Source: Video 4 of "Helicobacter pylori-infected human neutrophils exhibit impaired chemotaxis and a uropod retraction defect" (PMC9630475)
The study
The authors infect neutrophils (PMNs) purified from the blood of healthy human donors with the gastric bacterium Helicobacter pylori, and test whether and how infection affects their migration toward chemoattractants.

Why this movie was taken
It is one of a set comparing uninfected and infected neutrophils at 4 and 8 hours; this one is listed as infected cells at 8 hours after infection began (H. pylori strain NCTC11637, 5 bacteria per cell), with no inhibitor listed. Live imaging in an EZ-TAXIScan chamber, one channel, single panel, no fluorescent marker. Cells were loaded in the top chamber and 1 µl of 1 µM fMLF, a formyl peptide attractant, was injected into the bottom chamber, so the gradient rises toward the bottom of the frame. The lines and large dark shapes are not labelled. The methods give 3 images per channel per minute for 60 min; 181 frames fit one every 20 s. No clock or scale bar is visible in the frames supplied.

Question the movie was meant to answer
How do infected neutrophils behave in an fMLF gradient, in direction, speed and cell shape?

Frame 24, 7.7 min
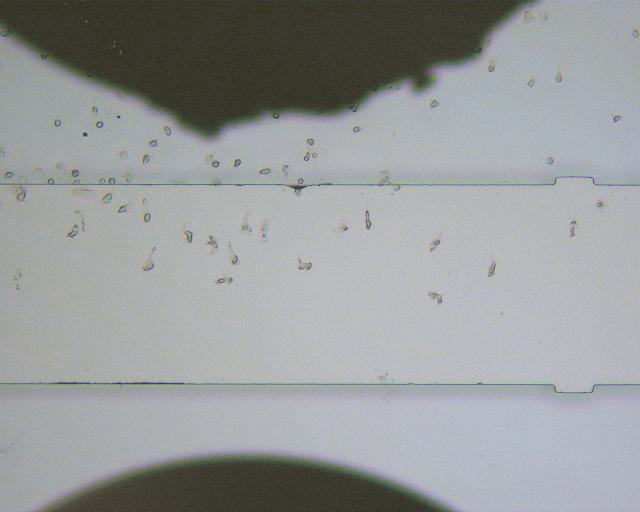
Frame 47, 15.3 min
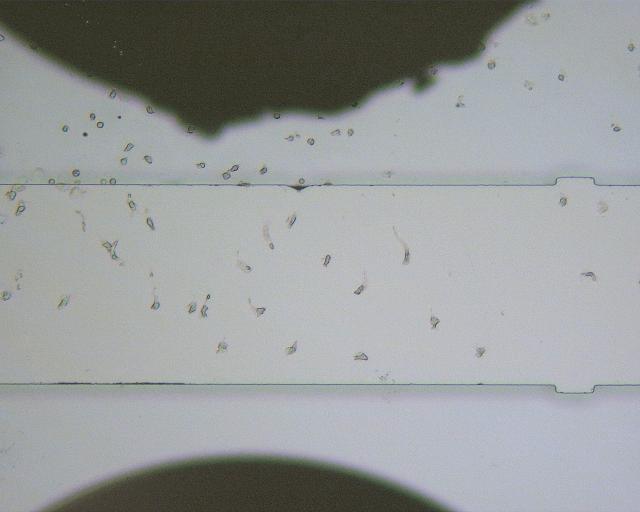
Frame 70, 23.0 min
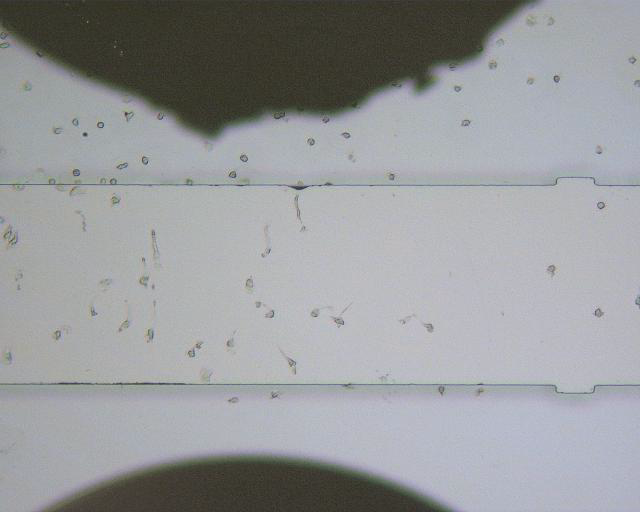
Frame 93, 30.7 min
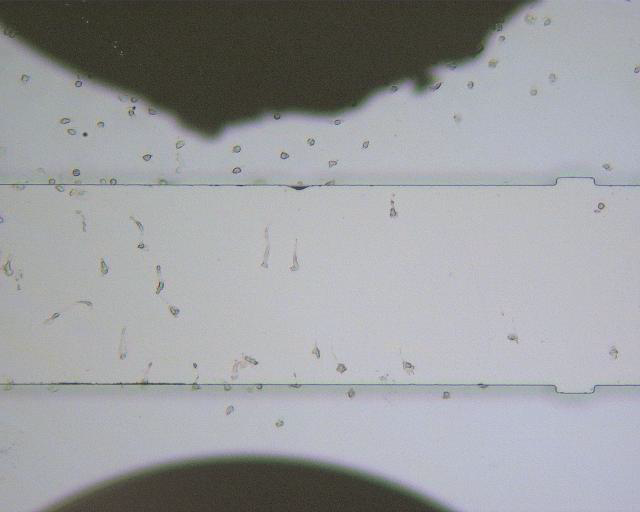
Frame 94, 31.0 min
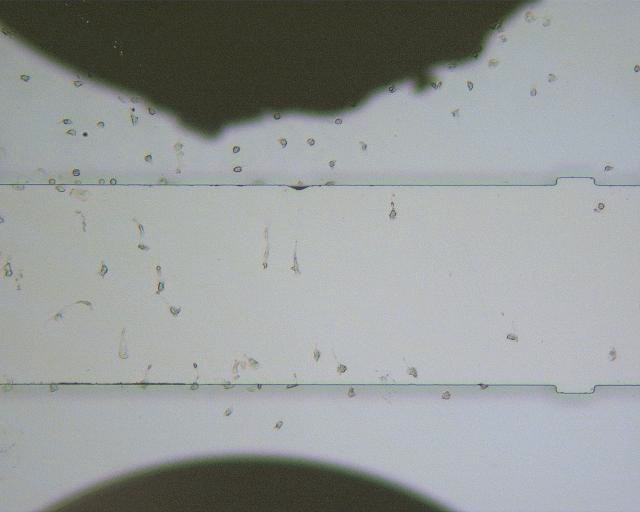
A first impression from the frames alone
A neutrophil keeps its rear anchored for most of the hour while its front keeps remodelling. Seen: this early entrant stops by about 4 min and stays pale, with an almost fixed rear, to 60 min. Its front extends, retreats and gathers, and by about 56-60 min the contrast is concentrated in a small dark tip ahead of a pale streak. Other cells pass it, so a gradient that fails everywhere is unlikely. Inference: protrusion and rear release are uncoupled, through adhesions that do not turn over, weak contraction or slow death. The late dark tip could be contents gathering at the front while the rear becomes an empty membrane strip, which ordinary tail retraction would not give.

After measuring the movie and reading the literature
Infected neutrophil stuck by its tail
One infected white blood cell stays fixed by its rear for about 55 minutes while its front creeps out, pulls back and rounds up; this is a severe single example of the tail-release failure the paper itself reports.

What is missing should be said first. There is no viability, integrin or myosin marker and no second movie of untreated infected cells at 8 hours, so the cause of this cell's arrest cannot be tested here.

The pale cell itself is real and is one cell throughout. It enters at a normal pace, its rear stops at 4-4.7 minutes and then stays within a few pixels to the end. Drift is negligible and two neighbours pass without touching or replacing it.

The front behaves differently. It creeps forward as a dark bead, stretches the cell to about 47 pixels by 34-36 minutes, withdraws, spreads into a pale fan and rounds up again from about 52 minutes. The first reader's late change needs correcting: a similar bead is present at 12-25 minutes, and the tail has lost most of its contrast by about 25 minutes. The final bulb has the area of a median channel object. Reversible spreading and rounding explains this better than contents being driven irreversibly into the tip. In the last seven minutes, however, the bulb changes shape no more clearly than a static residue, so slow death at the end is not excluded.

How common is it? Of nine objects that persist for at least 27 minutes in this movie, two are long with a fixed rear, and only this one moves its front. Elongated lasting objects are absent from both uninfected movies under one measure. But a stricter fixed-rear count does not follow infection neatly: five in infected cells at 4 hours, mostly compact bodies with still fronts, one compact body in uninfected cells at 8 hours, two in infected cells with the ROCK inhibitor, and eleven with blebbistatin, many touching the upper line. Front retreats of 9 pixels or more occur in four of those eleven. Most other long cells here and with the ROCK inhibitor creep forward.

The best explanation is failed uropod release, at the extreme of a range. Weak contraction and tight adhesion cannot be separated. The paper calls adhesion unchanged, yet its plotted means are higher in infected cells on both substrates, not significantly with three donors.

The defect is the paper's headline: the title names it, Fig. 1E shows a fixed tail and pale strip, Fig. 1G counts elongated cells, and Figs 3 and 7 show the elongated uropods in fixed cells. Filamin-A-null neutrophils show the same rear defect with normal front extension. Only the single cycle of the front on a fixed rear was not found described, and one untreated cell is thin support for it.

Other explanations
Excess adhesion or a sticky patch as the cause, alone or contributing: about 30%. For: a fixed rear, free passers-by; and although the paper calls adhesion unchanged, Supplementary Fig. 7A means are higher in infected cells on both substrates (roughly 300 against 100 on fibrinogen, 700 against 400 on serum, n=3, reported not significant). Against: nothing in this movie separates it from weak contraction.
Dying cell: about 15%. For: early paleness, final rounding, and no clear late shape change (0.92 against 0.94). Against: 34 px front advance then withdrawal at frames 20-124, and shape change still at frames 150-165. Slow death towards the end is not excluded.
Irreversible movement of contents to the tip, leaving an empty strip: about 10%. The tail does pale, but by about 25 min, and the bead disperses and re-forms.
Residue occupied by different cells: under 2%. Drift or focus artefact: under 2%.
These overlap and do not sum to 100%.

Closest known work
PMC9630475 (source, opened): the nearest; same assay, same defect, Fig. 1E shows the fixed tail. Left as new: only the hour-long front cycling of one cell.
PMC3808352 (opened): filamin-A-null mouse neutrophils polarize and extend in fMLP but do not retract the uropod and are over twice as long; its discussion cites MLCK-inhibited neutrophils whose thin rear stays anchored while a new front extends. Same: anchored rear, active front. Differs: mouse knockout or drug, measured over 10-15 min, no front cycling in the passages read.
PMC10431918, PMC13694715, PMC4221698 (not opened, search abstracts only): uropod detachment failure or release in other settings.

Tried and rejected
The kymograph front tracker of a check broke at pale gaps and was discarded. The rear value in a check for frames 12-20 (192) and the empty-box activity at frames 165-181 (5.49, probably a passing cell) were not used. My earlier claim that the bulb keeps changing shape at 53-60 min was withdrawn after the contrast-normalised test. My earlier claim that fixed rears are absent in controls and repeat strongly in V12 was narrowed after the linked count. Late one-way emptying of the tail was rejected on the contrast time course. Distances stay in pixels because no scale is given.

